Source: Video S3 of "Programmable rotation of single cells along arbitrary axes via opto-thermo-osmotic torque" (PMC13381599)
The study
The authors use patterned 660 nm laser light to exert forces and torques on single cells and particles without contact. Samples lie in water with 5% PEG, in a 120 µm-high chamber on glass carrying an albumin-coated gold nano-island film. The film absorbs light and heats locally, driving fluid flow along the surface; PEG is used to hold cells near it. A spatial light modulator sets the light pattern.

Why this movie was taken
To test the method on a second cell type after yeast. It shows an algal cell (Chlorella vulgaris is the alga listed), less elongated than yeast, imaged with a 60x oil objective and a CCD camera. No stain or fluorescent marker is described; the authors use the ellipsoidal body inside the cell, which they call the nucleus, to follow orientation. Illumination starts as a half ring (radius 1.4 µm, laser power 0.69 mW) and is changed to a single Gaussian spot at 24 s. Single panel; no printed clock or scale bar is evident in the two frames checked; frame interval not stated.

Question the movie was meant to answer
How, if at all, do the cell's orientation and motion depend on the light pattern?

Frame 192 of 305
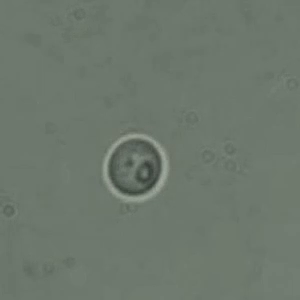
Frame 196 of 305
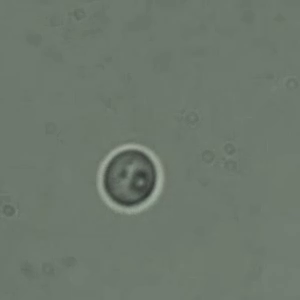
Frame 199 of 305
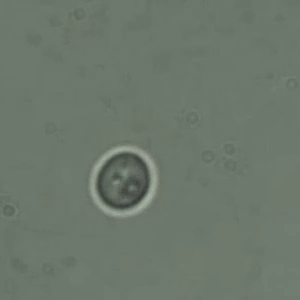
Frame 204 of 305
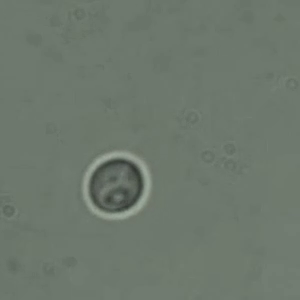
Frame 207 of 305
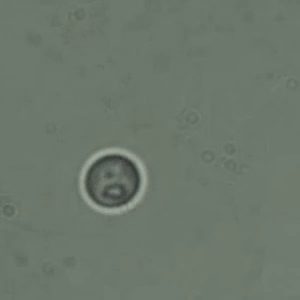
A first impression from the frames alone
Tumbling persists and runs about twice as fast under the presumed symmetric spot. Frames: similar views recur every 19-24 frames late in the movie, against 41-48 frames before 192, and the inner body now crosses the cell instead of staying on one flank. A centred, symmetric heat source should give no net torque, so a pattern change alone might be expected to stop rotation. Inference: the cell sits beside the spot rather than over it, or its own shape or absorption breaks the symmetry. The light itself is not visible and this is one cell with one transition.

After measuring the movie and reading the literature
Off-centre light spot probably spins algal cell faster
In one algal cell, changing the light from a half ring to a single spot was followed by a sideways shift, about five seconds of slow turning and then about three turns at roughly twice the earlier speed, as the paper predicts for an off-centre spot and plots for yeast.

What cannot be tested comes first. The light spot is invisible in this movie, and no movie has light off or a centred spot, so the cause in this cell is inferred. The evidence is one alga and one switch.

What is seen: under the half ring the same view of the cell returns every 42 frames, for about four turns, well beyond a shuffled-frame null. After the switch the cell slides about 21 pixels left and 17 down and changes focus. It makes one slow irregular turn until about frame 236, so the fast rhythm does not begin at 192 as first reported. Then come about three turns of 18-24 frames, with the inner body crossing at two depths per cycle. The ratio is about two. One measurement speaks against this: averaged over the late frames, similarity is higher at 42 frames than at one turn, and the one-turn peak beats only the 95% null. Unequal turns explain it, since single views match as well after one turn (0.86-0.96), but three turns is a small count.

Why a symmetric spot should turn a cell: it would not if centred, but the paper places it off-centre, with zero calculated torque at zero offset. I checked the geometry in the plastic-sphere movie. In 4 of 4 spot positions the image motion lay within 8 degrees of the direction to the marked spot. Measured sphere speed peaks at middle offsets rather than simply rising. On bare glass one yeast cell stood upright and did not turn.

In yeast, one cell, the half-ring period is about 32 frames in two of two episodes. Under the spot it is about 12-13 in one of two; the other gave no clean period. The same slow interval follows the one half-ring-to-spot switch there.

The speed contrast is already in the paper for yeast: 35.68 and 14.30 turns per minute, with extra drag blamed for slower end-over-end turning. For algae the text says only that both modes occur; no figure shows the alga (Figs 1-5, S1-S10 viewed). Hotter heating under the spot may contribute and is not separated.

What remains unreported is small: the algal speeds, about five seconds of slow turning, and a wobble in which the long axis swings between about 95 and 170 degrees around a rotation axis near 122 degrees. The delay may be a manual adjustment. Other papers opened already show cells or particles rolling beside heated spots. The finding is real and expected.

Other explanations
(1) Hotter, more concentrated heating under the spot, not the axis, sets the speed: for, 362 K against 348 K in the yeast model and faster PDMS turning at 0.4 than 0.2 mW; against, nothing here separates it; about 40% as a contributor. (2) Cell shape or uneven absorption breaks symmetry over a centred spot: for, non-spherical wobbling outline and an unseen spot; against, an off-centre spot suffices in a sphere, 4 of 4 positions; about 12% as main cause. (3) Lower drag because the cell lifted: for, halo and focus change; against, the slow frames 206-235 have the same halo and yeast spins fast in focus; about 10%. (4) The late period is really 42 frames with two similar halves, hence no speed-up: for, the lag-42 peak is the higher one and the one-turn peak passes only the 95% null; against, one-turn single-view matches of 0.86-0.96 and two focal depths per cycle; about 7%. (5) The operator moved spot or focus after the switch: would explain the delay; not testable; about 25% for the delay only.

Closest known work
PMC13381599 (source, opened) is the nearest: persistence and mechanism stated, speed contrast plotted for yeast; left over are only the algal numbers, the slow interval and the wobble. PMC10189788 (opened at passages): review by the same group; one low-power beam turns particles and cells lying at a distance from the laser about an axis parallel to the surface; no pattern switch in the passages read. PMC9358104 (opened at passages): cell held beside a heating beam and rolled by unbalanced thermo-osmotic flow, speed proportional to power; uses two lasers. PMC7615027 (opened at passages): microparticle rolls beside two laser-heated spots on gold; rate depends on geometry. PMC13161375 and PMC12893283: search abstracts only, not opened; other flow-based 3D rotation.

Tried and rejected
Threshold outlines before frame 190 were too noisy. Optical-flow direction before the switch was not used: its variances were close (609 and 848), so the early axis is not measured. The fixed-lag test for the late period is only marginal against a block-shuffled null; the claim rests on single-view recurrences. Yeast spot 1-155: no clean period. Only transitions 4 and 7 had frame differences below 0.15 grey level, so no repeated block explains the rhythm. Searches returned no separate report of algal rotation speed under pattern switching. Not run because impossible here: offset in S3, light off, centred spot.

